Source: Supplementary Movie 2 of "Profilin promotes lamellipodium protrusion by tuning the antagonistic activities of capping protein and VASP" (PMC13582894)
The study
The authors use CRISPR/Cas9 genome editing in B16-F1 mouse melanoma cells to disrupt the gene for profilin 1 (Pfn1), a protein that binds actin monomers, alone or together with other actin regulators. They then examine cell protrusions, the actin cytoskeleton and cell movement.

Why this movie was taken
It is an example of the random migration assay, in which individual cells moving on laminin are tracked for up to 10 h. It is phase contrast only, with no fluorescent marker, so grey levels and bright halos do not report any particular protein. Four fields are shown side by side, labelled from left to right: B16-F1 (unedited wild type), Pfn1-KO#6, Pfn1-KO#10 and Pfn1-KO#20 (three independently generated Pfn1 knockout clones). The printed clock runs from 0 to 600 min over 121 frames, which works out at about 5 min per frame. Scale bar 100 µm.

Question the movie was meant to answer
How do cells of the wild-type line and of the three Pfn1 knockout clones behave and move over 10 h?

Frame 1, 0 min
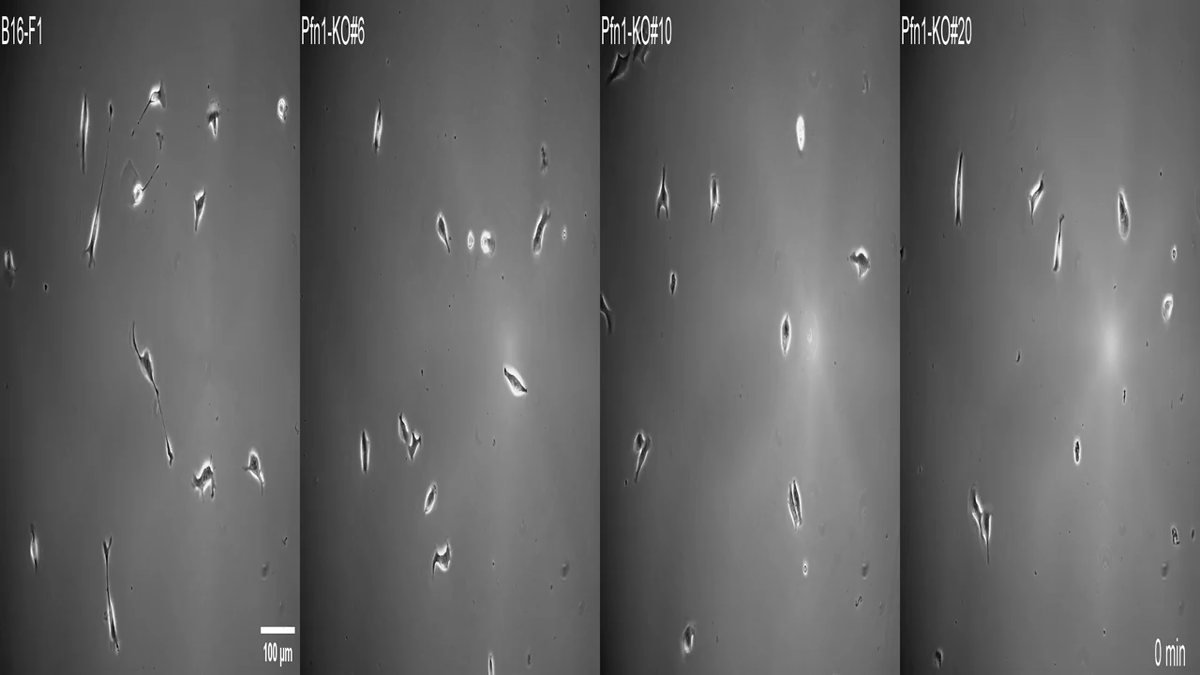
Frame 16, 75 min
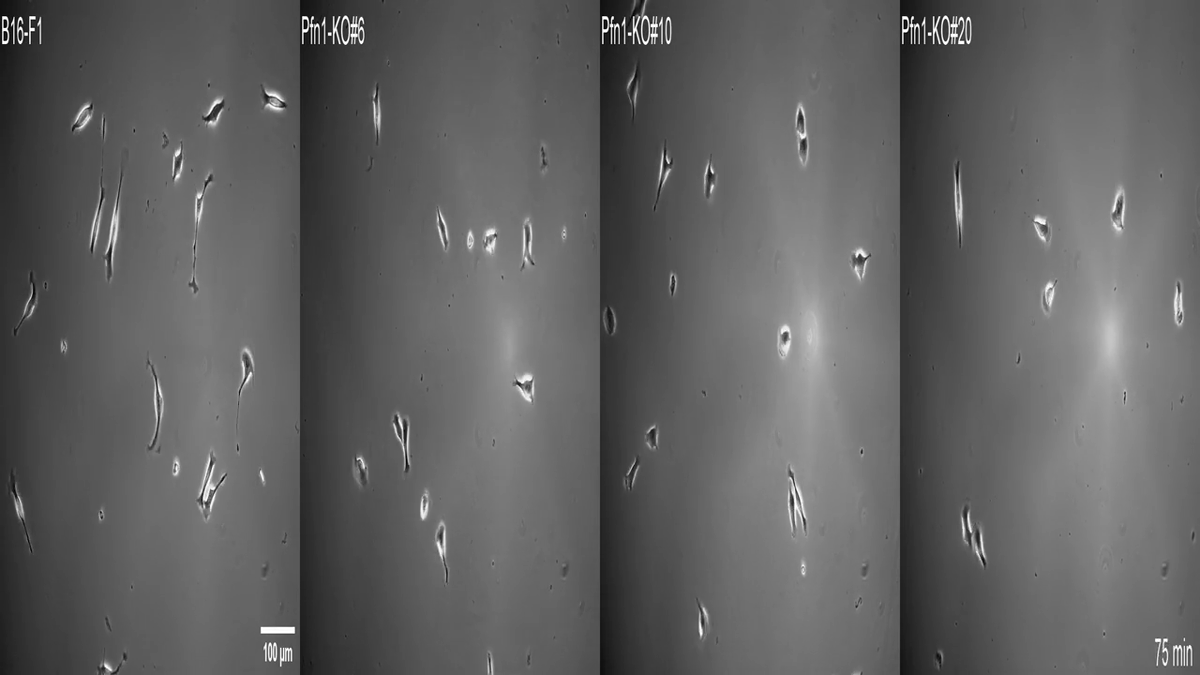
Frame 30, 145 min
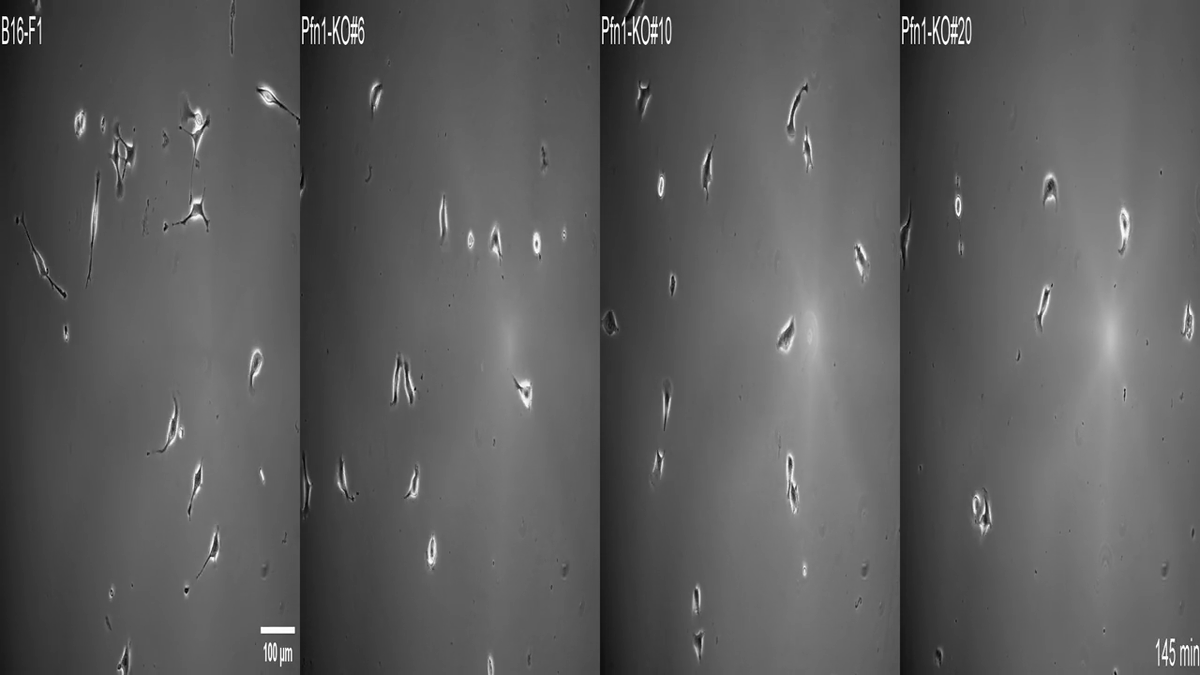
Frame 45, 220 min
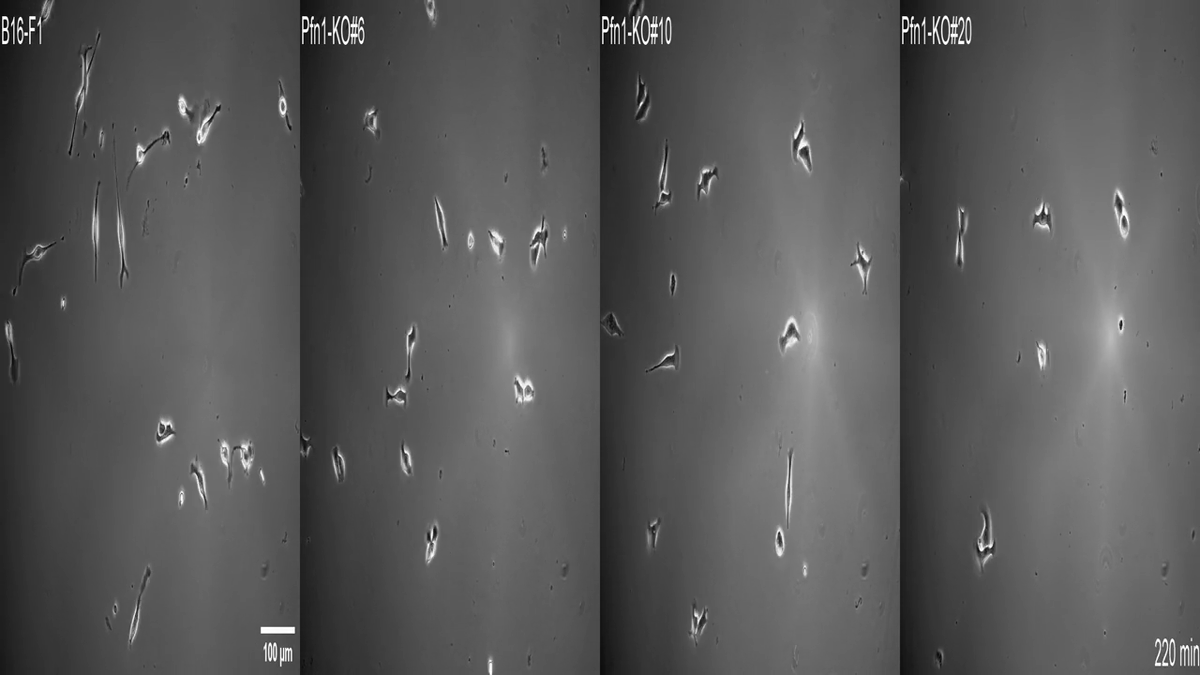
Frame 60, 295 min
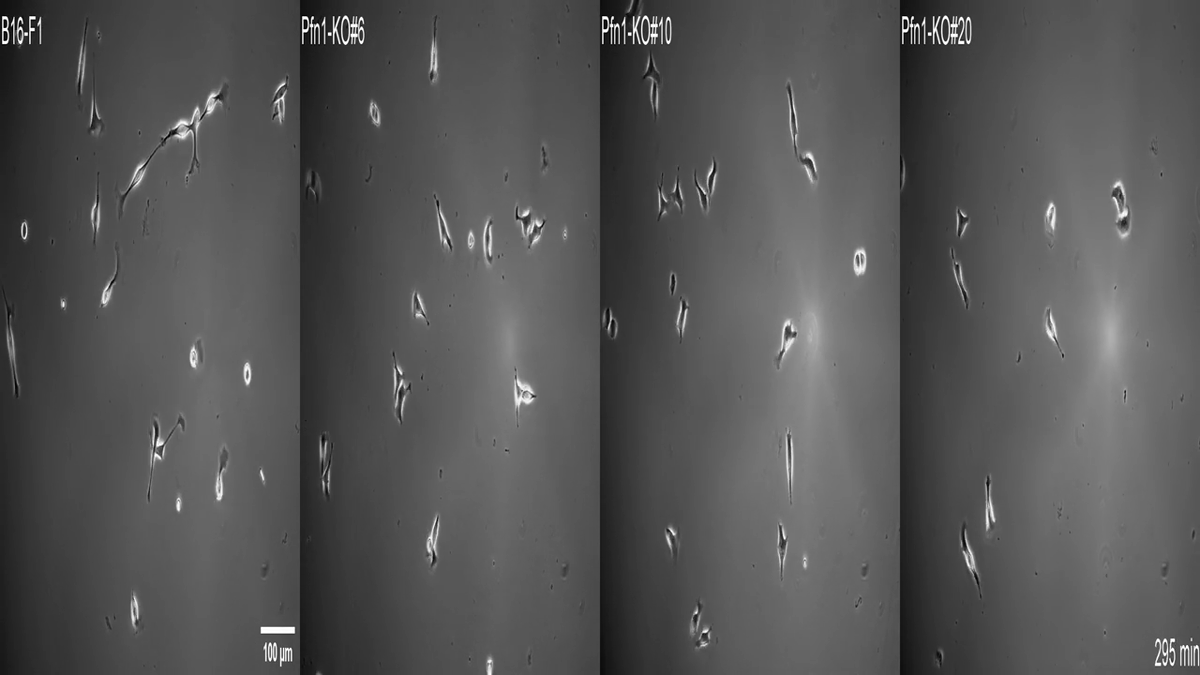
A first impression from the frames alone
A shed wild-type tail tip lies still for about an hour, then elongates and shifts toward the tip of a neighbouring cell. Frames: a small body appears at about 65 min where a long process had ended. It stays put to about 135 min, looks longer and darker at 145-150 min, shifts several of its own lengths toward a neighbouring spindle, and stops beside that cell's tip by about 170 min. It is compact and stationary again from 185 min, after the cell withdraws. The notes say torn tips stay put; this one does not. Inference: the neighbour may have pulled it through a retraction fibre too thin to resolve, or the fragment may be an adherent cytoplast with its own actin and myosin. Anucleate fragments able to crawl are known in other cell types.

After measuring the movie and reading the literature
Shed cell fragment moves to a neighbour's tip
In one wild-type melanoma field, one pinched-off end of a cell process lay still for about 70 min, moved about 50 µm in 20 min to the tip of a neighbouring cell, stayed there for over four hours and then vanished beside another cell; whether it was pulled by an unseen thread or crawled is not settled.

The first reader's observation holds up, as one event in one wild-type field. The end of a long process with a small forked lamella crept away from its own cell body until its stalk parted at about 60-65 min. The piece rounded up and stayed put from 70 to 140 min. In the next 20 min it stretched toward a neighbouring cell's process, moved about 36 px up and 5 px left, and stopped beside that cell's tip. Allowing for the roughly two-fold squeeze of the panels, this is about 50 µm. Fixed bodies in the panel stayed put, so it is not a stage jump.

The story continues beyond the reported window. The piece stayed for over four hours. At about 445 min another cell's lamella reached it; it turned dark, rode at that cell's rear corner and was no longer separate by about 485 min. Uptake, fusion or concealment cannot be told apart.

What moved it is not settled. No thread could be detected in the gap, and the neighbour's tip shifted only about 2 px while the gap closed by 27 px. So the cell did not simply tow the piece by retracting its process. Either an unseen fibre shortened, or the piece moved itself. Nor did the piece follow when a later visible contact was withdrawn.

I still put capture by an unseen fibre slightly ahead, at about one half. The direction matches the neighbour's tip within a few degrees and not the original parent. At the far end of the same neighbour, in the same minutes, a bead with a short stub followed the retracting end across a gap and vanished into it. Crawling by the piece itself is a serious rival, at about one third: it came from an advancing tip, and its speed is in the range of wild-type lamellipodial protrusion, though about twice the mean cell migration rate. Passive drift is unlikely, because loose bodies in this field mostly go down and this one went up, in a single bout.

A second shed piece travelled about 140 µm with no cell close for most of the way, but in the direction of loose drift, so it does not establish crawling. No clear repeat was found in Movies 7 and 8.

The paper uses this movie only for whole-cell migration. Uptake of left-behind cell material by neighbours is known, as are torn-off moving fragments. What is left as new is one case of directed movement to a neighbour; its cause is untested.

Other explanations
(a) The fragment moved by itself as an adherent cytoplast, about 0.35. For: it was an advancing lamella-like tip before pinching off, it moved front-first, and the neighbour's tip was almost stationary. Its 2.7 µm/min is within the wild-type lamellipodial protrusion range in Supplementary Fig. 6B (mean a little above 3) but about twice the mean wild-type migration rate in 6E (about 1.4). Against: rounded and still for 70 min before and 280 min after; its only large move was toward the neighbour's process; no lamella of its own is visible.
(b) Passive drift by flow, convection or tilt, about 0.05. Loose bodies do drift: Movie 7, 49 down and 10 up by my count; B16-F1 panel of this movie, 4 down and 1 small upward jiggle. The bias is not universal: Movie 8's fourth panel had 5 up and 0 down. In this field the fragment went against the trend, in one bout, and was stuck before and after.
(c) Debris pushed by the cell, under 0.03: it moved toward the cell.
(d) Leftover thread to the original parent, about 0.05: that process also retracts at f32-33, but lies to the right while the fragment moved left.
(e) Wrong identity or stage jump, under 0.02.
For f90-98, engulfment, fusion or concealment by the cell cannot be told apart in phase contrast.

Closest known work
PMC11473597 (migrasome review, opened at passages), the nearest opened: cells leave membrane bodies on retraction fibres, and detached ones can be internalised by neighbours. Same: left-behind cell material taken up by others. Differs: migrasomes are 0.5-3 µm and form over hours; this body is more than 10 µm even allowing for its halo and is a pinched-off process end. Left as new: one case of directed movement to a neighbour's tip hours before disappearance beside another cell.
PMC2645504 (cytofission model, opened at passages): crawling can tear a cell into pieces; cites moving keratocyte fragments. Differs: a model, Dictyostelium and keratocytes, nothing on a neighbour.
Not opened, openings only: PMC12341899 (locomotion of enucleated cells), PMC13419584 (motile neutrophil cytoplasts, preprint), PMC5938291 (islet macrophages capturing granules and particles). No melanoma case was returned.

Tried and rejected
Tether detection by line filter: nothing above controls in f28-33 (an earlier version gave no output); the score of -0.89 at f34, against a control 5th percentile of -0.70, coincides with renewed near-contact. Automatic tip tracking fails at f26, f34 and f37-40, where it picks other parts of the cell, so only f29-32 is used. Second shed fragment (pinched off f4-5, still f5-13, then y 509 to 605 over f14-36, about 140 µm at 1.2 µm/min): looked like crawling, but goes the way loose bodies drift in this field, so it is not used as evidence. Movie 8 third-panel lone fragment: a second speck drifts the same way. Movie 8 first-panel rounded body: no cell near when it shifts, and identity across viewed frames 68 and 75 not checked; bright body in the same panel: slow downward drift. Knockout fields: tracked compact bodies are mostly fixed dirt, so no genotype claim.

